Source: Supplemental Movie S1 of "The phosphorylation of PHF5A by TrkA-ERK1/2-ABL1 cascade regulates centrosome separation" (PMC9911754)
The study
The authors work with human cell lines, including Daoy (a Shh-type medulloblastoma line), and test whether phosphorylation of the spliceosome protein PHF5A, and the kinases TrkA and ABL1, have a role in centrosome behaviour, cell migration and proliferation.

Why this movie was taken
It is one of four movies (S1 to S4) cited together for live medulloblastoma cells in tests of low-dose dasatinib (ABL1 inhibitor) and taletrectinib (TrkA inhibitor). The caption gives only the movie number, so whether this one is an untreated control or a drug treatment is not known. The cells are most likely Daoy stably overexpressing EGFP-CETN2 (green; GFP-tagged centrin-2, a centriole protein). Single panel, one colour, no labels or clock seen in the first and last frames. The methods state one image every 10 min for 24 h (UltraVIEW VoX), but a related figure legend says every 5 min, so the interval is uncertain. Scale not given.

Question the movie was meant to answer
How do these cells move, and do they divide, over the recording, for comparison with the other treatment conditions?

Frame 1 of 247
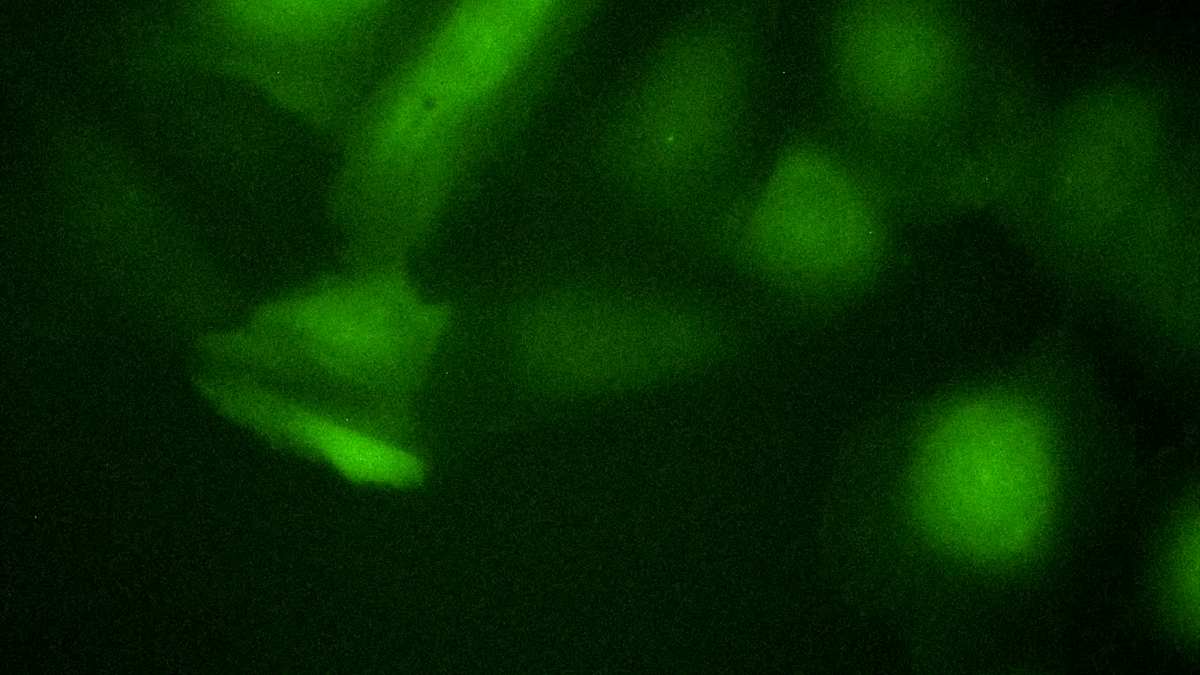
These are living human tumour cells, most likely Daoy medulloblastoma, spread on a surface with open space that they could crawl into. Each carries EGFP-tagged centrin-2, a small calcium-binding protein of the centriole lumen. A G1 cell normally has one centriole pair at its centrosome, duplicates it in S phase, and uses the two centrosomes as spindle poles in mitosis. Between divisions the centrosome organises microtubules that help polarise a crawling cell, while actin drives the front forward and myosin retracts the rear. The study asks whether TrkA, ABL1 and PHF5A phosphorylation affect these behaviours; whether these cells received a drug is unknown.

Most of the tagged centrin-2 is diffuse, as expected when it is overexpressed, since most centrin-2 lies outside the centrosome, in cytoplasm and nucleus (PMC3737541). The signal therefore outlines cell bodies, and its uneven brightness probably reflects expression level and cell thickness. One dim cell has a sharp point that could be its centrioles, but elsewhere they are hard to resolve.

The cells appear mostly in interphase: some are elongated, and two angular neighbours border the open space. The bright round body beside the gap sits within a broad, faint skirt, so it is probably the thick, nucleus-containing centre of one spread cell, though a cell rounding for mitosis cannot be excluded. Direction of movement cannot be judged yet.

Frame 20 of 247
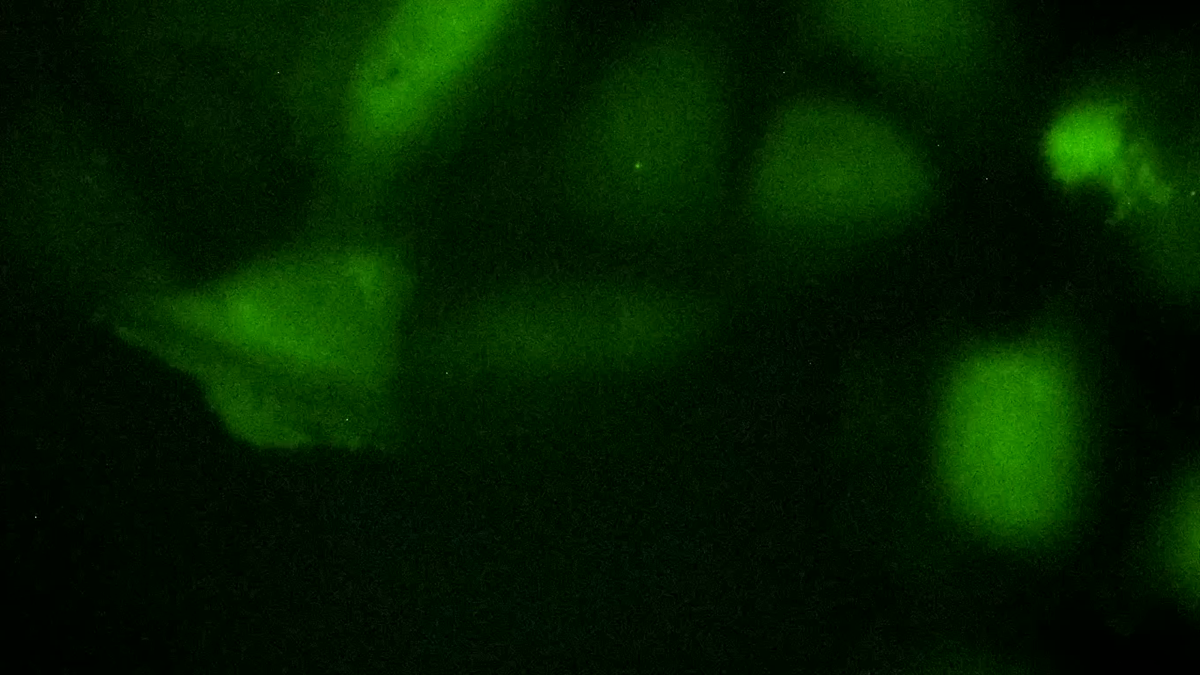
The cells crawl and reshape, but none visibly divides over this stretch, roughly 1.2 to 2.5 hours. The lower angular neighbour flattens its thick, bright margin into a thinner, ragged sheet, and the pair draws out a point away from the group, consistent with actin-driven protrusion. The elongated cell above narrows where it met them and draws back, probably as myosin retracts its end.

At the far side of the group, the dim spread cell contracts abruptly. Between frames 4 and 5 (5 to 10 minutes) its thin cytoplasm pulls away from its neighbour, its outline becomes lobed and its EGFP-centrin-2 brightens; by frame 6 it is smaller still, and it later trails irregular lobes. Adhesion loss under myosin tension could act this fast. Its lasting roughness suggests blebbing or dying more than smooth mitotic rounding, but this is uncertain.

The bright body by the gap elongates slightly without dividing, so it was not rounding for mitosis. The sharp point in the dim cell travels with that cell, supporting its identity as a centrosome.

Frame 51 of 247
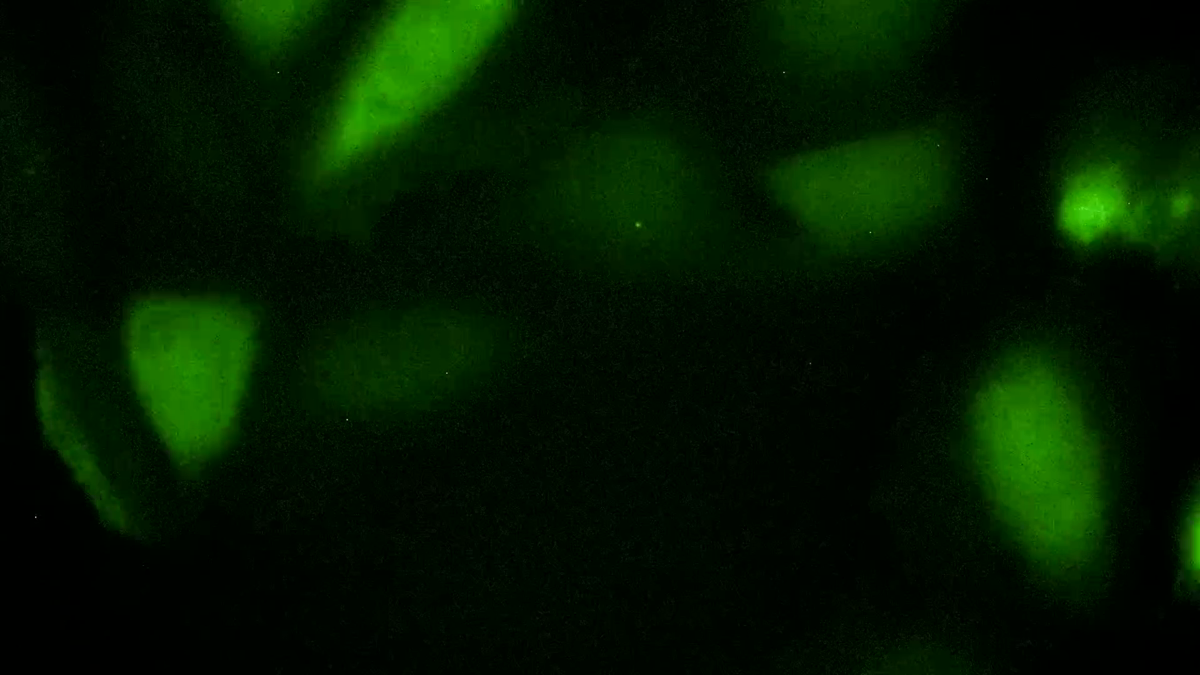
The angular structure at the gap now behaves like one crawling cell, so my earlier "two neighbours" was probably wrong. Its thin, ragged rim and thick body advance together, with a dim band between them. This fits a ruffled leading edge thick enough to hold more EGFP-centrin-2, a thin lamella, and a nucleus-bearing body behind. A rear point, prominent around frame 30, shrinks into the body by frame 46, probably through adhesion release and myosin contraction. By frame 51 the body is compact and has moved roughly its own length, with the rim ahead.

The dim elongated cell behind it shifts the same way, but whether it follows through contact is unclear. The sharp point moves with its dim cell while other specks stay fixed, strengthening the centrosome reading.

The bright body by the gap turns angular, then elongates without dividing; no cell visibly divides. The ragged bright body stays lobed and nearly stationary, still consistent with a dying cell.

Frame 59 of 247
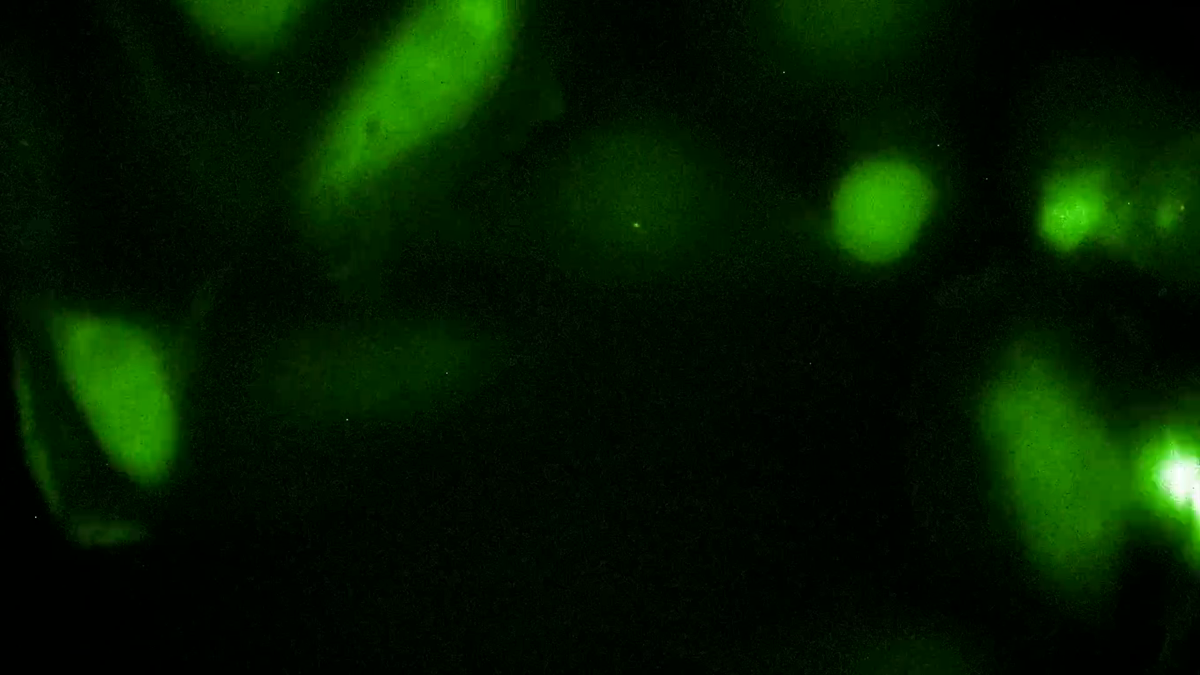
A cell near the ragged body is probably entering mitosis, the first candidate division here. It is tapered and spread at frame 52, loses its point by frame 55, and is a smooth, compact, brighter sphere by frame 59, roughly 30 to 60 minutes later. In mitotic cells, CDK1 activity loosens adhesions while RhoA-driven myosin stiffens the cortex and osmotic pressure rounds the cell, making room for the spindle. Its projected area halves while its total signal rises by less than a tenth, so it brightens because the same EGFP-centrin-2 is packed into a thicker body. Detachment or early death could also round it; no spindle poles are resolved, so only a division would settle this.

The crawling cell keeps advancing, its body narrowing behind the thin rim while a fine tail remains at the rear, probably a still-attached retraction fibre.

An extremely bright cell pushes in beside the oval body, changing from rounded to pointed and back within a few frames, which suggests vigorous protrusion or blebbing. Its glare blurs any contact between them.

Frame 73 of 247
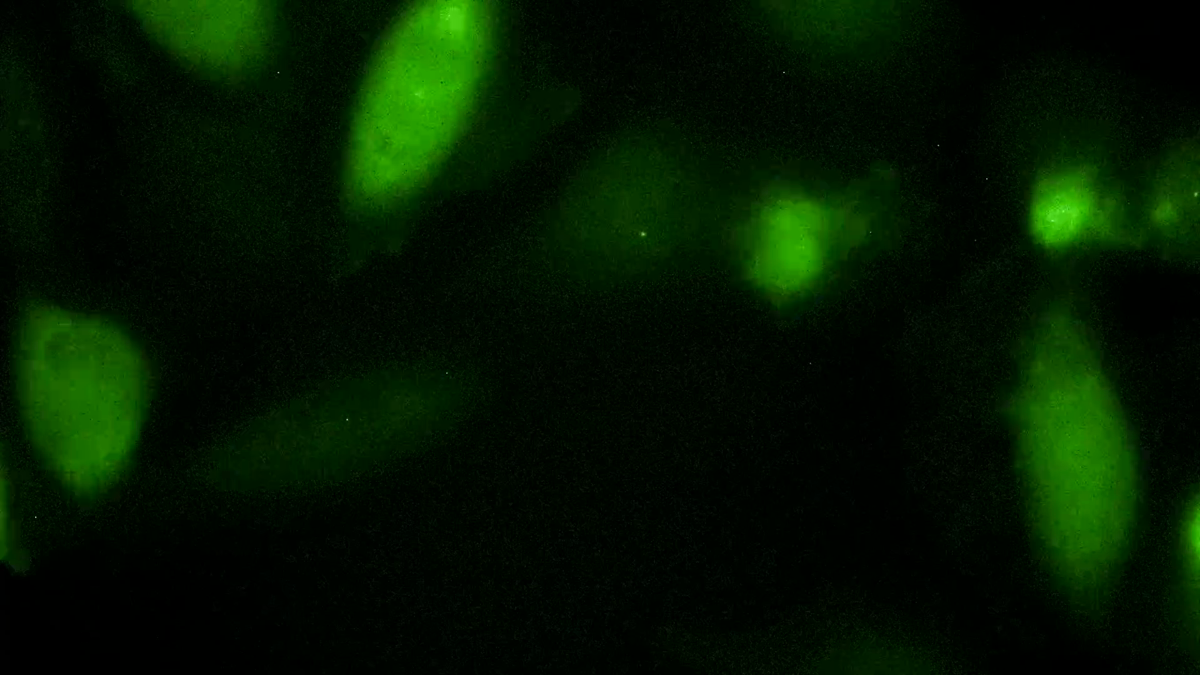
The cell that rounded near the ragged body is probably leaving mitosis, and may have divided. It stays smooth until about frame 64, having been round for 50 to 100 minutes, becomes angular, stretches at 68 and shows three clefted lobes at 69. By frames 71 to 73 a compact body carries a thinner, ragged lobe at one side. Elongation, clefts and vigorous bulging fit a contracting actomyosin ring with an unstable polar cortex, as cells re-adhere at mitotic exit. Two separate daughters are not yet distinct, so re-adhesion of one cell, or blebbing before death, remains possible.

The crawling cell completes a retraction step over roughly 55 to 110 minutes. Its rear tail broadens into a corner that is drawn in by frame 66, probably by myosin contraction as adhesions release, and the body then advances behind its departing rim. The dim elongated cell extends a taper toward it, still without evidence of contact guidance.

As the extremely bright cell withdraws, the oval body narrows and grows a pointed end, so its whole thick cell body is changing shape.

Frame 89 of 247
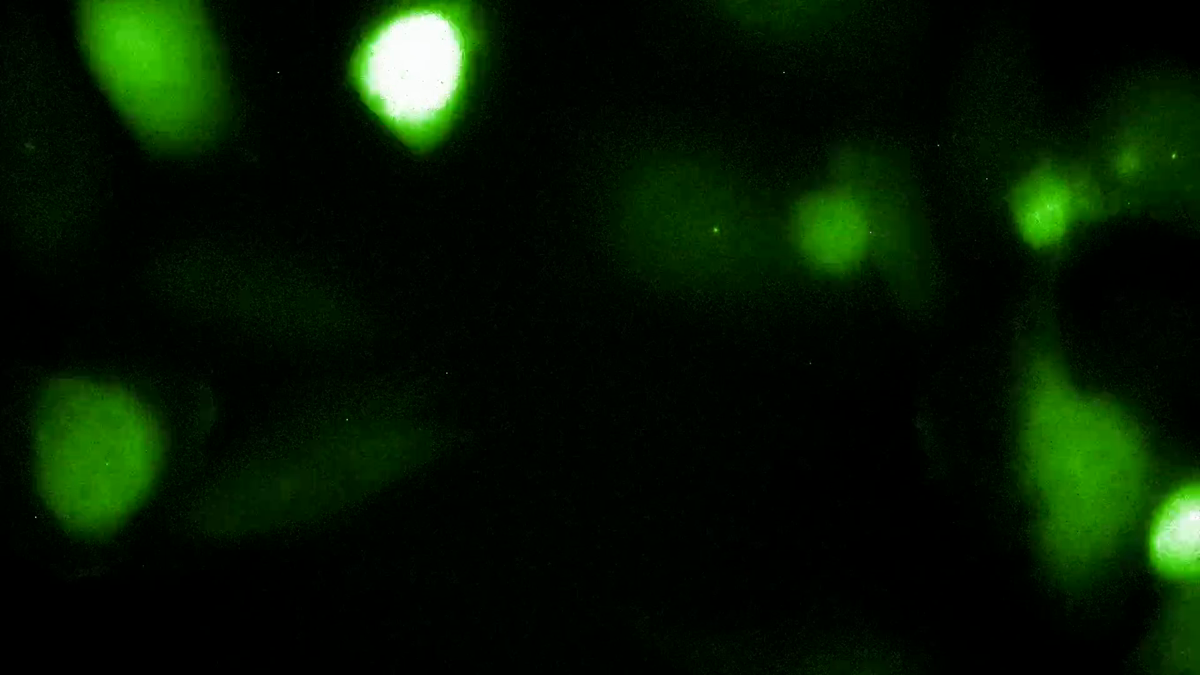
The large oval cell with a thin sheet at its edge abruptly contracts, another strong mitosis candidate. It is long and spread through frame 84, compact with a very bright core by 86, and smaller and saturated by 89. The collapse takes about 10 to 20 minutes, a pace typical of mitotic rounding in cultured cells. Thickening would concentrate its EGFP-centrin-2, but saturation hides any spindle poles. A slight point remains, and detachment or early death could look similar, so two daughters are needed to settle it.

Its neighbour spreads a broad, ragged-fronted lamella from about frame 78 to 86, then the thick body moves into that space as the sheet disappears, probably by protrusion followed by myosin contraction. The crawling cell draws in its pointed rear and rounds up as a faint new rim forms at its side, perhaps as it reorients.

The cell that left mitosis now shows two overlapping bodies, which favours a division. A compact body stands out from a dimmer, lobed one from about frame 83, and by 86 to 89 it is a sharp-edged sphere, about three quarters of the mother's rounded diameter, lying on a spreading sheet. Half the mother's volume would give a sphere of that size, so this is probably one rounded daughter on its flattening sister; a thick cell body within a single spread cell is the alternative. The probable centrosome travels with its own dim cell toward the pair.

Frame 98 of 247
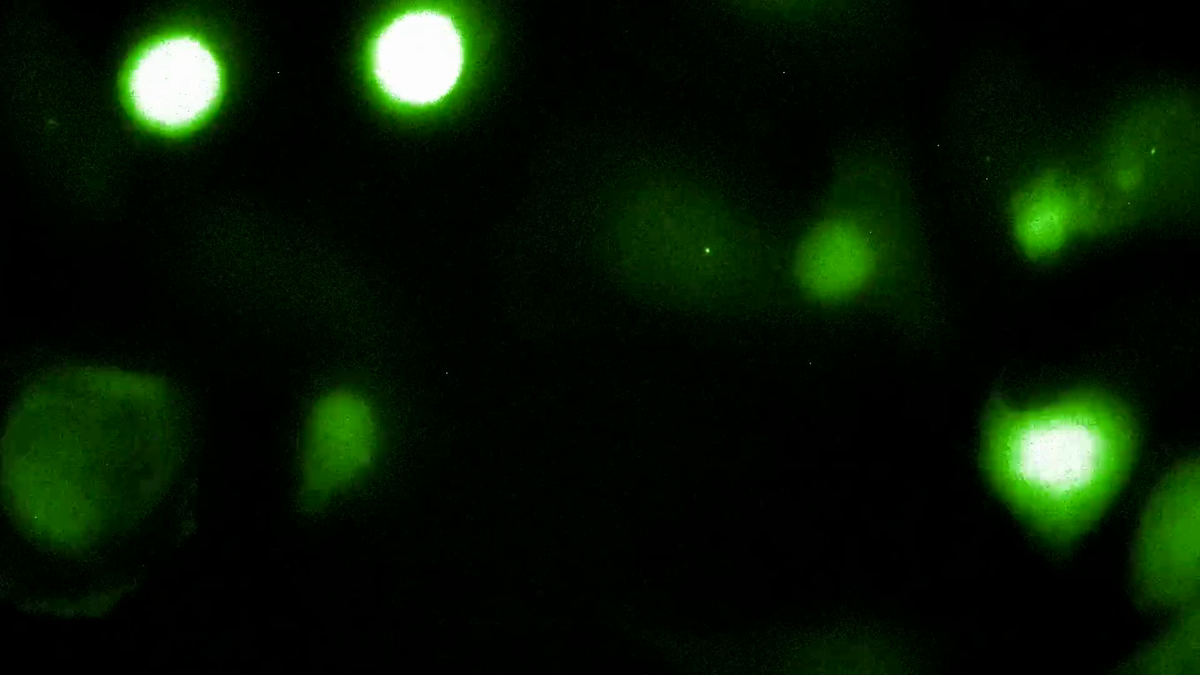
Several cells round up within this 35 to 70 minutes, but none visibly divides. The large cell that contracted loses its last point by frame 91 and holds a smooth sphere. Its oval neighbour contracts by frame 91 and becomes a similar sphere by about frame 97. Smooth, sustained rounding fits mitosis, in which a stiffened cortex and osmotic pressure round the cell, though detachment or early death remains possible and saturation hides any spindle poles.

The tapered cell below the ragged body draws in its extension by frame 95, then thickens and brightens sharply by frame 98. It is still angular, so this may be early rounding or a strong retraction. The dim elongated cell collapses to a small tapered body between frames 93 and 95, probably as adhesions release under myosin tension.

The crawling cell does the reverse: it flattens and dims as its EGFP-centrin-2 spreads through thinner cytoplasm. A faint curved rim forms along its lower side, supporting reorientation by new protrusion.

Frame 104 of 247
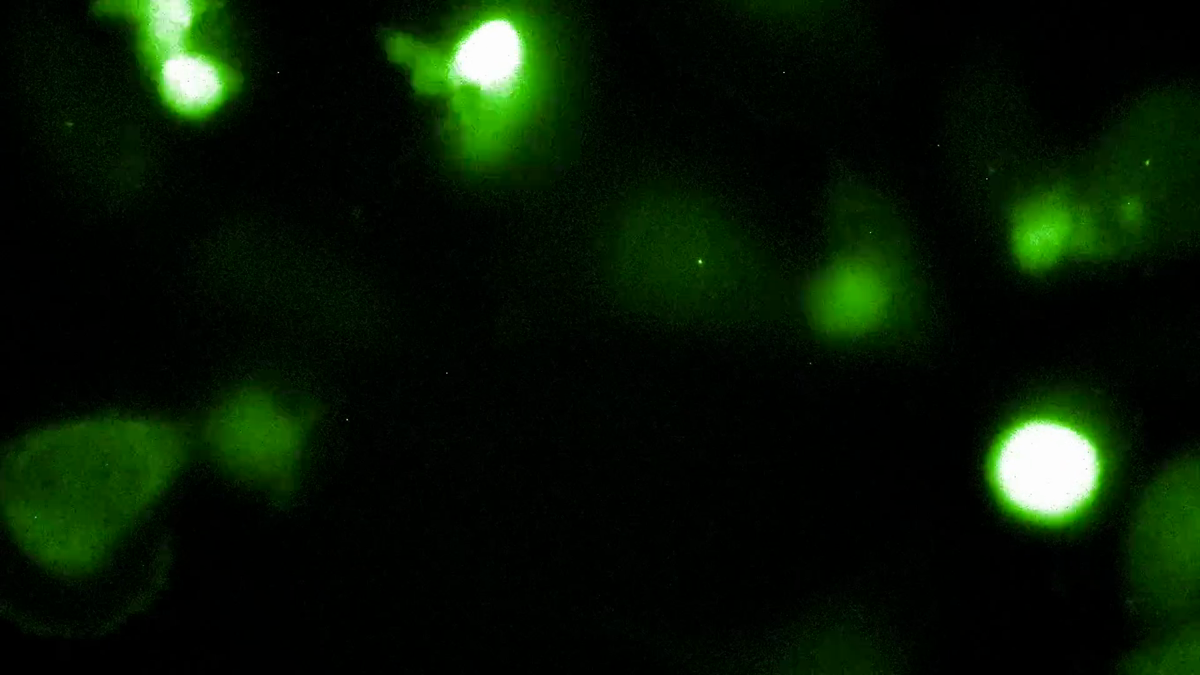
One of the two smooth spheres now appears to divide, more openly than the early pair did. It stays compact through frame 102, pinches into two similar, closely apposed bodies at 103, and pushes out ragged protrusions by 104. This fits cytokinesis, in which RhoA drives an actomyosin ring at the equator and blebs or new protrusions form as the daughters re-spread. Saturation hides the spindle poles and one body lies at the field edge, so the daughters still need following. Its neighbouring sphere throws out irregular lobes at 103 to 104 around one bright core. That could be mitotic exit or violent blebbing before death; two daughters are not resolved.

The angular tapered cell loses its corners and becomes a smooth sphere by 103 to 104, favouring mitotic rounding over simple retraction.

The crawling cell's body contracts into a wedge while its thin curved rim persists and widens by 104. The small cell beside it re-extends short points and moves up to it, possibly touching.

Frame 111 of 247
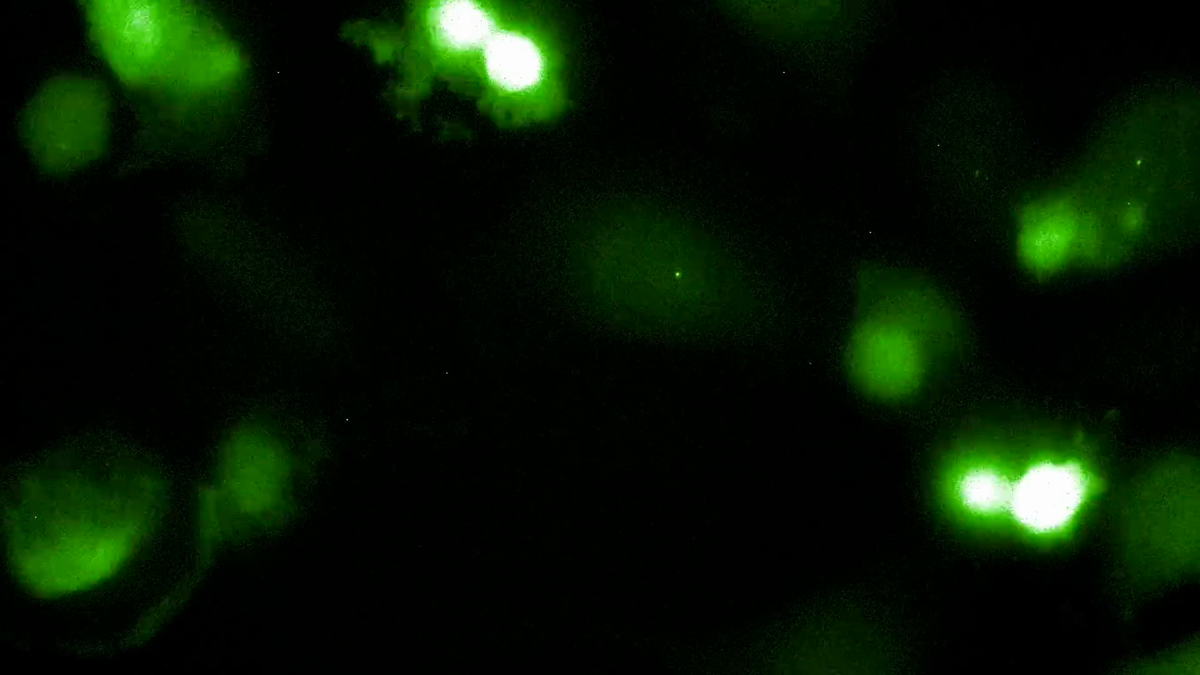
The round cell below the ragged body now appears to divide, the clearest division so far and support for its earlier mitotic reading. It stays a smooth sphere through frame 109, elongates at 110 and becomes two touching bodies by 111, about 5 to 20 minutes later. Spindle-driven elongation and a contracting actomyosin ring would explain this. Its unequal bodies may reflect focus and saturation; new ragged edges suggest cortical blebbing or early re-spreading.

The lobed cell also favours mitotic exit over death: it stretches into an irregular chain by 106, then resolves into two compact bodies by 109 to 111. Beside it, the previously divided pair spreads a broader, dimmer sheet, consistent with re-adhesion, though its daughters are hard to separate. A dim neighbour brightens and becomes compact from 109, without yet showing its fate.

The crawling cell withdraws its corner from the small cell, and its body thickens toward the curved rim, favouring movement that way. A thin strand then reaches the small cell; its owner is unclear.

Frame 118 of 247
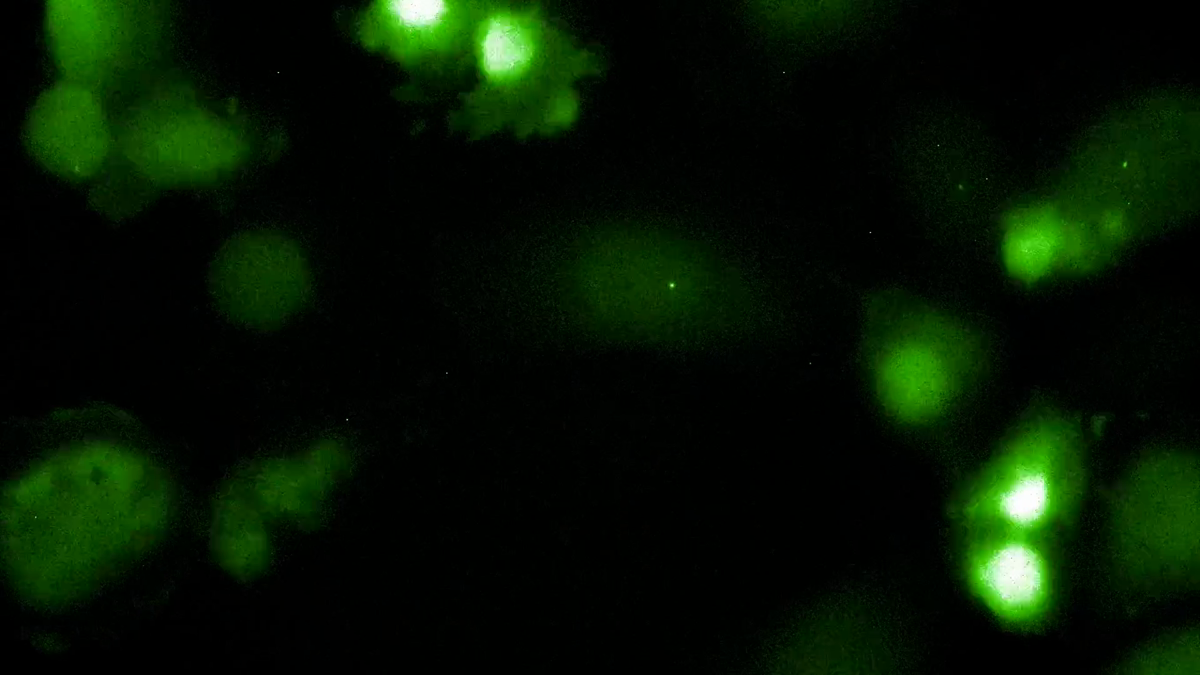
The second dividing cell's two daughters are now distinct, which strengthens the division reading. They look similar in size at frame 113, so their earlier inequality was probably focus or saturation. The pair briefly extends a thick arm to a neighbour, withdraws it by 115, swings about a quarter turn and separates by 118 as one daughter spreads. Uneven re-adhesion would explain this turning; any remaining midbody bridge is unresolved.

The other compact pair also draws apart and dims above ragged lamellae, further favouring mitotic exit over death. The first dividing cell's daughters part as well, one staying thick at the field edge while the other spreads a ragged sheet. Beside them, the dim neighbour that began to round at frame 109 is a smooth sphere through 118 with a sharp focus near its margin, so it is a mitosis candidate of its own.

A very dim spindle-shaped cell shortens to a smooth disc by frame 116, another mitosis candidate, although simple retraction is possible.

The crawling cell redistributes its thick edge into an even, flatter body by 115 as its curved rim fragments. This weakens my reading of movement toward that rim. The small cell elongates, then becomes lobed.

